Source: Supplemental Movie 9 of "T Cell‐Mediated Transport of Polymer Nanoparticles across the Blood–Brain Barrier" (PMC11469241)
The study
The authors attach 200 nm PEG-coated fluorescent polystyrene nanoparticles to activated mouse effector/memory CD4+ helper T cells and test how these cells behave at the blood–brain barrier, in culture and in mice.

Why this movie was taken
It belongs to the live imaging of T cells on a monolayer of primary mouse brain microvascular endothelial cells stimulated with TNF-α, under flow. Single panel. Differential interference contrast (grey) shows T cells and endothelium; nanoparticles, if present, would be green (epifluorescence). No green is evident in the first and last frames, so it is unsure whether the T cells here are unmodified controls or carry nanoparticles; which behaviour the clip illustrates is also unsure. T cells settled at low shear (0.2 dyne/cm2) for 5 min, then flow was raised to 1.5 dyne/cm2. One frame every 10 s, clock 00:00 to 24:50 (min:sec). White arrow: flow direction, by the paper's convention. Yellow arrow: not explained, probably marks the T cell followed. Scale bar 30 µm.

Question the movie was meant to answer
How does an individual T cell behave on the endothelial monolayer over time under flow?

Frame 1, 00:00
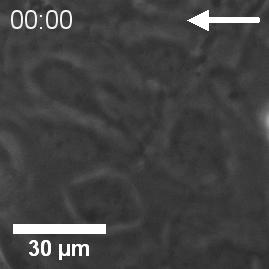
The endothelial cells here form a flat, continuous sheet that stands in for the blood-facing wall of a brain vessel. Large pale-rimmed ovals, roughly 20 µm across, are probably their nuclei bulging above very thin cytoplasm; the cell borders are hard to trace. In other work on this barrier, TNF-α makes such cells display more ICAM-1 and VCAM-1, which T cells grip through the integrins LFA-1 and VLA-4. An arrested T cell then typically flattens, polarises and crawls, often against the flow on ICAM-1, until it finds a place to cross or lets go. Tight junctions make permissive sites scarce, so crawling can be long.

The experiment asks which of these steps a single T cell completes while shear pulls on it, and, in the wider study, whether 200 nm particles on its surface would hinder them. No particle signal is evident here, so this cell could be an unmodified control.

At the start, the endothelium within view is intact and carries no clearly recognisable T cell. The one candidate is a bright, refractile body cut off at the upstream edge, probably a rounded T cell still sitting above the monolayer; its adhesion and motility cannot yet be judged.

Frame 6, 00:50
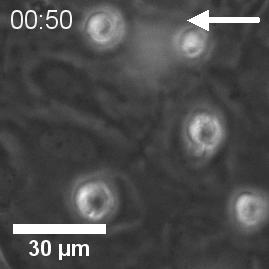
T cells are now reaching the endothelium from the stream, but most have not yet proved they can hold on. Several pass as blurred or fleeting bodies, and one sharp, rounded cell seen at 00:30 is gone ten seconds later, so early contacts look brief. This fits the low-shear settling phase, although the clip does not mark the shear change.

One T cell has probably arrested: it appears by 00:30 as an elongated body and keeps its place on the same endothelial cell through 00:50, drawing in toward a rounder shape with a small lobe left at one end. Its main body shifts only a few micrometres, so this is reshaping more than crawling. Integrin binding to ICAM-1 and VCAM-1 probably anchors it, with actomyosin pulling the lobe in.

The four other round cells have only just appeared, and their adhesion is untested. The refractile body at the upstream edge left within ten seconds, so it was probably a T cell in transit.

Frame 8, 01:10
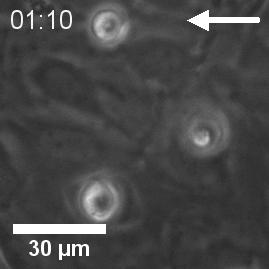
The endothelium is sorting the new arrivals. Two of the round T cells, one near the upstream edge and the smaller one, are gone within ten seconds, so their contacts were probably too weak or too brief to engage enough integrin bonds. Two others stay for the full 20 s on the same endothelial cells and have probably arrested. They shift only about 2 µm, slightly upstream, and remain round, so this could be rocking or early spreading as easily as the start of crawling.

The cell judged arrested earlier draws in its last lobe by 01:00, then begins to flatten: by 01:10 its thick, refractile core is much smaller, while its faint outer rings keep an outline about 16–17 µm wide, no narrower than before. A cell letting go would be expected to stay thick or narrow its contact, so this is probably early spreading, with new integrin bonds pulling the body down onto the endothelium. A lift out of focus could look similar, but the cell keeps its place. Nothing here suggests crossing.

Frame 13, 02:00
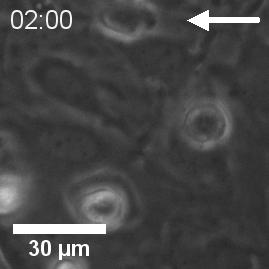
The arrested T cells are changing from round bodies to flattened ones, one after another, as adhesion strengthens. A thick, round cell refracts strongly, so losing its bright rim means it is thinning over the endothelium. The cell near the centre of the upstream half loses the last of its bright core by 01:40 and becomes a broad, dim disc in the same place, completing its spread. Another T cell turns irregular at 01:30, then thin and dark, and by 02:00 is elongated along the flow axis, with its upstream end advanced several micrometres, so it is probably polarising. The third stays round until 01:50, then broadens and dims.

Integrin bonds to ICAM-1 and VCAM-1, with actin pushing out the cell edge, probably drive this; a flatter cell also meets less drag. A passing cell touches the third at 01:30 and is gone ten seconds later, without dislodging it. The two arrivals at 02:00 are untested. Dimming alone does not show crossing.

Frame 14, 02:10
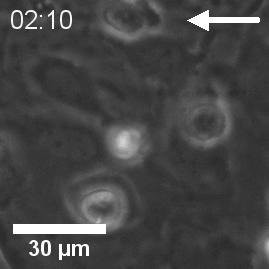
The T cells that have already spread keep their grip while newcomers continue to come and go, so the endothelium still holds only a minority of arrivals. Both cells that appeared at 02:00 are gone by 02:10, so their contacts probably never matured into firm integrin adhesion. Two new refractile T cells have taken their turn, one among the three arrested cells and one at the upstream edge, and neither is tested yet.

The elongated T cell shifts its body and upstream lobe another 1–2 µm against the flow, continuing its earlier advance, which supports polarisation and perhaps the start of crawling. The flattened disc-shaped cell stays put but now shows a clearer narrow extension from one side, across the flow. This is probably an actin-driven protrusion probing the endothelial surface, though an endothelial ridge beside it could look similar. The third arrested cell barely changes. No T cell shows evidence of crossing.

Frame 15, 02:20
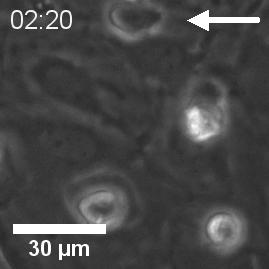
The disc-shaped T cell appears to break its symmetry, going from flat spreading toward a front and a rear. Where it showed a narrow extension across the flow at 02:10, there is now a broad, thin, dark lobe, which supports a T cell protrusion over an endothelial ridge. Actin is probably pushing this lobe forward.

A very bright, irregular body now covers the disc's original site. It appears within ten seconds, as suddenly as the other arrivals, and is much brighter than the flattened cell was, so it is more probably a T cell that has landed on the disc than the disc's own body gathering into a rear. Its hold is untested.

The elongated T cell draws its downstream end about 2 µm upstream while its front barely advances, merging its lobe into one smooth oval. Its body is catching up with its front, which strengthens the case for crawling against flow.

The third cell holds. The refractile cell among the arrested three is gone, another brief contact. A round cell now sits near the upstream edge, either newly arrived or the edge cell carried about 15 µm downstream.

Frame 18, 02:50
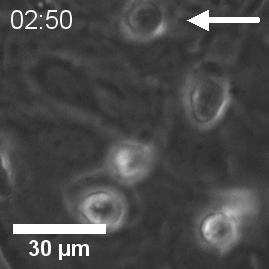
The flattened T cells are reshaping from one end while newcomers are washed past. The bright body over the disc-shaped cell is gone by 02:30, so a T cell lay there only briefly and failed to hold; beneath it the spread cell remains as one thin oval, elongated across the flow. It is still polarising: by 02:50 its trailing end has drawn in 3–4 µm toward the dark lobe, probably through myosin contraction as integrin bonds release there, so it may be starting to crawl across the flow.

The elongated T cell also pulls its downstream end in by 3–4 µm, but its upstream front stays put. It becomes rounder, so this is rear retraction without net advance.

The third cell holds despite another T cell touching it at 02:40. That visitor is gone by 02:50, and the round cell now nearby is probably a new arrival. The round upstream cell has held for 30 s but has not flattened, so its grip is still untested; it now shows a small point at its edge. No crossing is evident.

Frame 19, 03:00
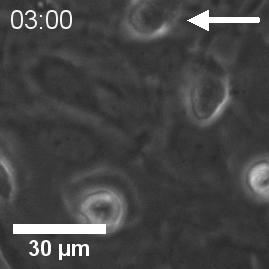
The endothelium sheds its loosely held T cells while the flattened ones stay. The round upstream cell, after holding for at least 30 s, is gone, as is the round visitor beside the third cell. The upstream cell never flattened, so its few integrin bonds probably gave way, and it leaves a clean endothelial surface behind. The blurred T cell beside it at 02:50 may have knocked it loose. The round cell now at the upstream edge is about 20 µm away, too far for crawling in 10 s, so it is probably a new arrival.

The elongated T cell regains a front: a thin lobe reaches a few micrometres upstream, and its rear follows by 1–2 µm. After the earlier rear retraction, this looks like stepwise crawling against flow, with actin probably extending the lobe and myosin pulling up the body.

The disc-shaped cell thins slightly and barely moves, and the third cell holds. No crossing is evident.

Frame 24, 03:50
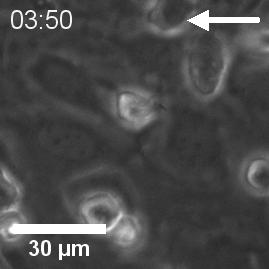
Two of the arrested T cells have moved from reshaping to real crawling. The disc-shaped cell travels about 8 µm across the flow, its whole body sliding into the area its thin dark lobe had occupied, so that lobe was probably the leading front, with the rear drawn in behind it. The elongated cell moves roughly 6–7 µm against the flow, confirming the stepwise advance suspected earlier. Both move gradually, near 8–10 µm/min, so each probably makes integrin bonds at the front as actin advances it and breaks them at the rear through myosin pulling. Their different directions show that shear alone does not steer them.

A newcomer settles by 03:30 between the arrested cells, shifts about 3 µm upstream by 03:50 and shows a small dark point on that side, probably an early protrusion. The round cell at the upstream edge holds for 50 s and dims centrally, perhaps beginning to spread. The third cell stays put, now touched by another arrival. No crossing is evident.

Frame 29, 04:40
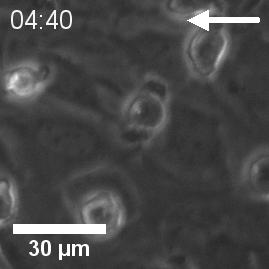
The newest settled T cell, between the arrested cells, converts its first grip into a broad, flat contact. It loses most of its bright, thick core by 04:20, then pushes out two thin dark lobes on opposite sides, both across the flow, by 04:30. Actin probably drives both lobes while integrins anchor them. Two rival fronts suggest the cell has not settled on one direction, and the small upstream point seen earlier has not become its front. Dark lobes alone do not show crossing.

The disc-shaped cell keeps crawling across the flow, but its rear draws in about 7 µm while its front gains only about 2 µm, so it shortens. The elongated cell continues some 5 µm upstream and is slipping out of view. The round cell at the upstream edge dims and flattens by 04:00, which fits spreading.

The third cell holds after its visitor vanishes by 04:00. A bright newcomer at 04:40, on the downstream side, already shows a small upstream lobe but is untested.

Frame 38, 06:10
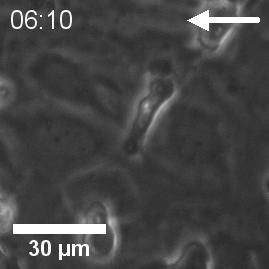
The T cell between the others stretches across the flow instead of choosing a direction. Its round body thins by 05:10, and the cell lengthens from about 20 to nearly 30 µm as both ends extend. Actin is probably pushing at two opposed fronts while integrins hold the middle. By 06:00 one end carries a broad dark lobe while the other narrows to a tip, so the first may be winning. The bright core and upstream rim argue that the body is still on top of the endothelium, though the dark ends could be early probing beneath it.

The stream stops supplying T cells: none lands from about 05:00 on, after arrivals in most frames before. This fits the switch to high shear after 5 min, as in closely related assays (PMC11999694), so the cells now seen have probably passed the shear-resistance test. The downstream newcomer moves about 12 µm with the flow in 90 s, slow enough for crawling or shear-driven slipping but not free detachment. Its upstream lobe was therefore probably a trailing rear or tether.

The disc-shaped cell keeps crawling across the flow, at about 5 µm/min. The upstream-edge cell slips gradually out of view upstream. The T cell beside the large endothelial oval flattens and lengthens across the flow, while another T cell crawls into view.

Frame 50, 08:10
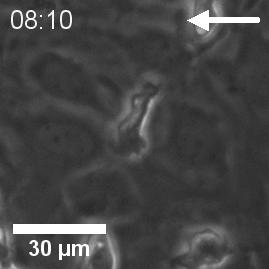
The T cell between the others reverses its internal contest: the end with the broad dark lobe at 06:10 gives way, and the formerly narrow opposite end takes over. The first lobe fills out into a thicker, rimmed end by 06:50, then fades and draws in about 7 µm, mostly after 07:30. Meanwhile the other end roughly doubles in width into a thin dark lobe, while gaining only a micrometre or two. My suggestion that the first lobe was winning therefore does not hold. Actin growth has probably shifted to the other end, with myosin and integrin release pulling up the new rear, so the cell polarises across the flow without yet travelling far. The dark lobe could be probing the junction or slipping beneath the endothelium, but the bright core and rim still place the body on top.

The third cell, long stationary, now crawls about 7 µm across the flow, leaving the endothelial oval visibly intact. Another T cell crawls fully into view near the opposite, upstream corner.

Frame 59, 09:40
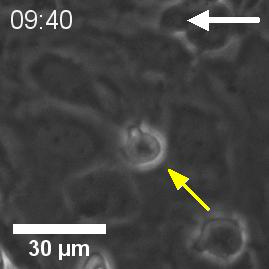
The T cell between the others completes its rear retraction and then stops rather than crawling on. Its former first lobe narrows to a stalk by 08:40 and is pulled in by 09:00, so the cell shortens from nearly 30 to about 15 µm and gathers where its broad front lay. That supports the switch of front seen earlier, with myosin contraction and integrin release probably drawing up the rear. The front spreads and ruffles until 08:40 but gains only about 3 µm, and the cell then becomes compact.

Faint endothelial ridges were already converging at this spot before the cell covered it, so it may be pausing over a junction where several endothelial cells meet; in related cultures about 40% of T cells crossed at such tricellular junctions (PMC8121105). The arrow now marks the cell, but its bright upstream rim and remaining knob say much of the body is still on top; the dark centre alone does not prove entry. Weakening adhesion is the alternative, though flow has not moved it.

The third cell crawls mostly out of view across the flow. The T cell near the flow arrow loses its thick, bright core between 08:20 and 09:00 and becomes broad, dark lobes bordered by a bright endothelial edge. It may have spread very thin or slid partly beneath the endothelium; the frames do not decide.

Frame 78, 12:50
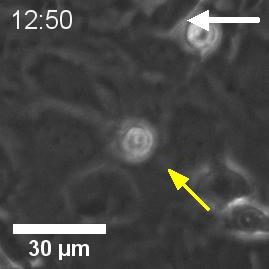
The marked T cell thickens instead of crossing, yet keeps its hold. Its dark centre fills with a thick, bright core by 10:10, which shifts about within the cell while small dark protrusions appear and are withdrawn, the clearest on the upstream side at 12:00. These are probably short actin-driven probes of the endothelial surface. By 12:50 the cell is a compact, refractile disc, so its bulk is still on top. Its outline, pale halo included, stays near 14–15 µm, so the cell gathers its body upward more than it narrows; actomyosin tension over persistent integrin bonds could do this. It drifts only 3–4 µm, mostly downstream.

By contrast, the T cell nearest it on the upstream side crawls about 17 µm across the flow, at roughly 5 µm/min. Its bright rim breaks up by 12:50, leaving a dark, flat outline. Slipping beneath the endothelium could produce this, but so could thinner spreading. Another spread T cell crawls in behind it and now touches it.

Near the flow arrow, the flattened cell's dark lobes draw back from view by 10:50, and a round, bright T cell then moves in from the nearby field edge and settles there by 12:00. It is either another cell or the same one thickening again after leaving view.

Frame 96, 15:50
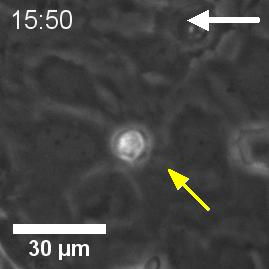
Near the flow arrow, a T cell probably crosses the endothelium. Its bright, refractile body sits in one place and shrinks steadily, from about 60 µm² at 13:50 to 23 µm² at 15:40, and a dark, thin patch appears beside it by 15:30. At 15:50 the bright body is gone and a thin, granular outline with no pale rim remains. In this assay, a change from bright to dark marks the part of a T cell that has passed beneath (PMC11999694). A cell simply washed off, as earlier in this clip, left clean endothelium; this one leaves material behind, so detachment alone fits poorly. Very thin spreading on top remains possible.

The marked T cell instead stays rooted while repeatedly reshaping. At 13:20 it briefly thins, leaving an off-centre bright core, then thickens again and puts out only short lobes before ending as a bright ball. It drifts only about 2–3 µm, mostly downstream. Actomyosin is probably drawing it up against an integrin anchor; its refractile bulk argues against crossing.

The two touching T cells separate by 14:20. One crawls about 15 µm, partly against the flow, and regains a pale rim, which favours thin spreading over passage beneath. The other crawls about 30 µm downstream and across the flow until nearly out of view, its narrow end trailing, probably a rear being pulled in. Contact did not hold them together.

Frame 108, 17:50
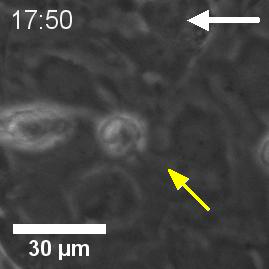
The marked T cell relaxes from its bright ball and thins again, so its thickening was reversible rather than a step toward detachment. It flickers in thickness until 17:10, then loses most of its bright core. By 17:50 it is a dimmer, irregular body with a dark patch and a small upstream knob, although its outline hardly widens. Easing myosin tension and renewed actin growth probably let the body settle onto its integrin contact. It has moved only about 4–5 µm, across and slightly with the flow. A faint patch just upstream from 16:50 could be a thin protrusion, even one slipped under the endothelium, or an endothelial ridge; the remaining rim and core keep most of the body on top.

The T cell near the flow arrow stays thin, granular and rimless from 15:50 to 17:50. This persistence strengthens the reading that it has crossed and not been washed away.

Another T cell crawls in from the downstream edge against the flow. Its front stalls until 17:10, then advances about 14 µm in 40 s as the cell flattens, so stretching probably adds to its speed. It ends a few micrometres from the marked cell. The upstream-edge T cell also crawls against the flow, mostly out of view.

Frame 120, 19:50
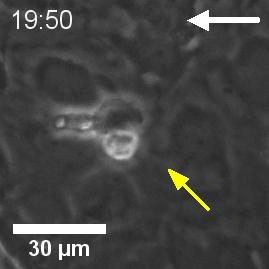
The T cell that came from downstream crawls up to the marked one and pushes a broad, thin front past it. It reaches the marked cell by about 18:30. A dark lobe then forms at its front by 19:30 and widens by 19:50, taking over part of the marked cell's former place, while the thick body shrinks to a narrow stalk with bright knobs. Front and rear both advance at roughly 10 µm/min against the flow, the front fastest at the end, so actin probably drives the lobe while myosin empties the rear into it. A wide dark lobe fed through a narrow neck could mean the front is slipping beneath the endothelium, but a very flat lamellipodium on top would look similar.

The marked T cell shifts 3–4 µm across the flow, probably nudged or making room. It regains its bright core by 18:10, so the spreading I reported was short-lived. It stretches briefly at 19:30, then ends as a bright ball, still on top.

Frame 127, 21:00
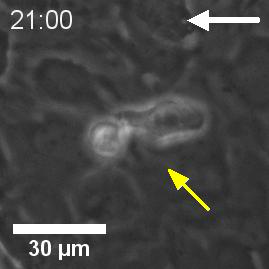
The crawling T cell passes the marked one and keeps going against the flow, now faster than before. Its front and rear each advance about 20 µm in 70 s, roughly 17 µm/min, so the cell travels as a unit rather than merely stretching. The narrow stalk loses its bright knobs by 20:20 and follows closely, probably as myosin squeezes the rear forward and integrin bonds release there while actin renews the front. The neck between stalk and lobe moves upstream with the cell; a cell threading through one pore would probably keep its neck at that spot. This, with the pale rim sharpening along its side, weakens my suggestion that the front was slipping beneath the endothelium.

The marked T cell broadens briefly around 20:10, then rounds again, ending about 4 µm downstream. A bright bridge on its upstream side from 20:40 could be its own protrusion or a contact with the passing cell. Its thick, refractile body remains on top, still anchored.

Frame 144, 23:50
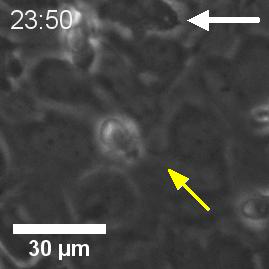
The passing T cell breaks contact with the marked one by 21:30 and crawls upstream out of view. Its rear advances at roughly 17–21 µm/min until 22:50, then slows to 7–10 µm/min, perhaps because its hidden front has paused or turned. The cell keeps its pale rim, and its neck travels with it all the way. It uncovers an apparently unbroken endothelial sheet, so it was almost certainly crawling on top, with actin probably leading and myosin drawing up the narrow rear.

The marked T cell keeps a small upstream knob after they part, so at least part of the bright bridge was its own. It drifts about 4 µm against the flow, and by 23:50 broadens with a dark lobe on its upstream flank. Renewed actin protrusion is likely, but it has spread and rounded up before, and its bright bulk remains on top.

Another T cell crawls in across the flow on the downstream half, then stalls by 22:50 beside an endothelial oval as its rim becomes irregular, probably from ruffling or spreading. A further T cell enters at the upstream edge.

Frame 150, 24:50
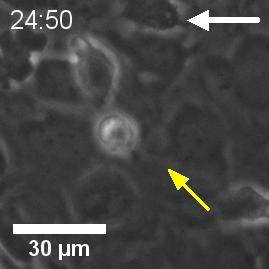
The marked T cell pulls in its latest protrusion and ends the clip as a round, refractile disc, about 15 µm wide including its pale halo, much the same outline as at 09:40. The dark lobe is gone by about 24:10, so this was another reversible reshaping; the cell shifts only about a micrometre. Actomyosin probably tightens it over a persistent integrin anchor. Its thick body is still on top, so this cell resists shear for a long time without visibly crossing.

The T cell that had stalled beside the endothelial oval resumes crawling across the flow. Its thin, dark front advances steadily at about 11 µm/min, the rear follows, and its tip comes to rest against or almost against the marked cell. The continuous pale rim favours crawling over the endothelium, though the thin front's exact level is unresolved.

The T cell at the upstream edge flattens from 24:10, replacing its bright core with a dark lobe reaching 7–8 µm downstream. At the downstream edge, a dark, ragged, lobed area with no bright body widens and draws bright endothelial edges tight around it. This is probably a T cell spread beneath the endothelium, but it came from outside the view, so its crossing was not seen and thin spreading on top is not excluded.

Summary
The TNF-α-stimulated endothelium probably holds T cells through integrin bonds to ICAM-1 and VCAM-1, while actin and myosin reshape and move them; no molecule is labelled here. Until about 05:00 T cells keep arriving and most leave within seconds, whereas those that flatten (01:10–02:20) mostly stay. By 03:50 two of these crawl at 8–10 µm/min, one across the flow and one against it. The T cell later marked by the arrow settles by 03:30, flattens by 04:20 and stretches across the flow to nearly 30 µm by 06:10. It switches its dominant end by 08:10, pulls in the other by 09:00 and thickens into a compact disc by 12:50. It then alternates between thick (15:50) and thinner states (17:50, 23:50), with short protrusions but a steady outline near 14–15 µm, and ends about 10 µm from where it was at 09:40. Near the flow arrow another T cell's bright body shrinks from 13:50 and is gone at 15:50, leaving a thin, dark, granular outline, so it probably crosses. From 18:30 a further T cell crawls up to the marked one, passes it and leaves upstream. At 24:50 the marked cell is a thick, refractile disc on an endothelial sheet with no visible gap.

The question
The movie answers this largely for one cell. The marked T cell arrests, spreads, polarises without travelling far, then stays within about two cell diameters for over 20 minutes, sending out and withdrawing protrusions without visible crossing (03:30, 06:10, 09:40, 12:00, 15:50, 24:50). Related work calls such behaviour probing (PMC11999694). Its neighbours show other outcomes: brief contact and loss (00:50–03:00), crawling in several directions (03:50, 12:50, 21:00) and one probable crossing (15:50). The thin dark lobes cannot be placed above or below the endothelium, so brief entry by the marked cell remains possible. The shear change is not labelled, but arrivals stop at about 05:00, as expected from the protocol. No particle signal appears in any frame, although it is obvious on T cells in companion clips, so these are almost certainly unmodified cells. This clip alone cannot show whether nanoparticles affect the behaviour.

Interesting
1. The marked T cell swaps its dominant end (06:10–09:00), then cycles between thick and thin where endothelial ridges already converged before it arrived. It may be probing a tricellular junction, a common crossing site in related cultures (PMC8121105), or may be unable to stabilise a front. The cycling is clear; the cause is a guess. Labelled VE-cadherin and T cell F-actin, with mild ROCK inhibition, would help separate these.

2. T cells crawl against, across and with the flow, at about 5 to 21 µm/min; the fastest exceeds the 3–10 µm/min reported for this kind of barrier (PMC11999694). CD4+ T cells on artificial surfaces move upstream on ICAM-1 and downstream on VCAM-1 alone (PMC6527389), so local ligand balance or endothelial topography may guide them as much as shear. The variety is clear, but the sample is small. Tracking many cells with ligand imaging, reversed flow and ICAM-1 blockade would test this.

3. One T cell probably crosses (13:50–15:50) while the marked cell, on the same sheet and under the same flow, does not. Local junctions, the T cell's own state or chance could decide; I am unsure. A T cell membrane label with a junction marker, imaged in depth, would confirm the crossing and compare the two sites.

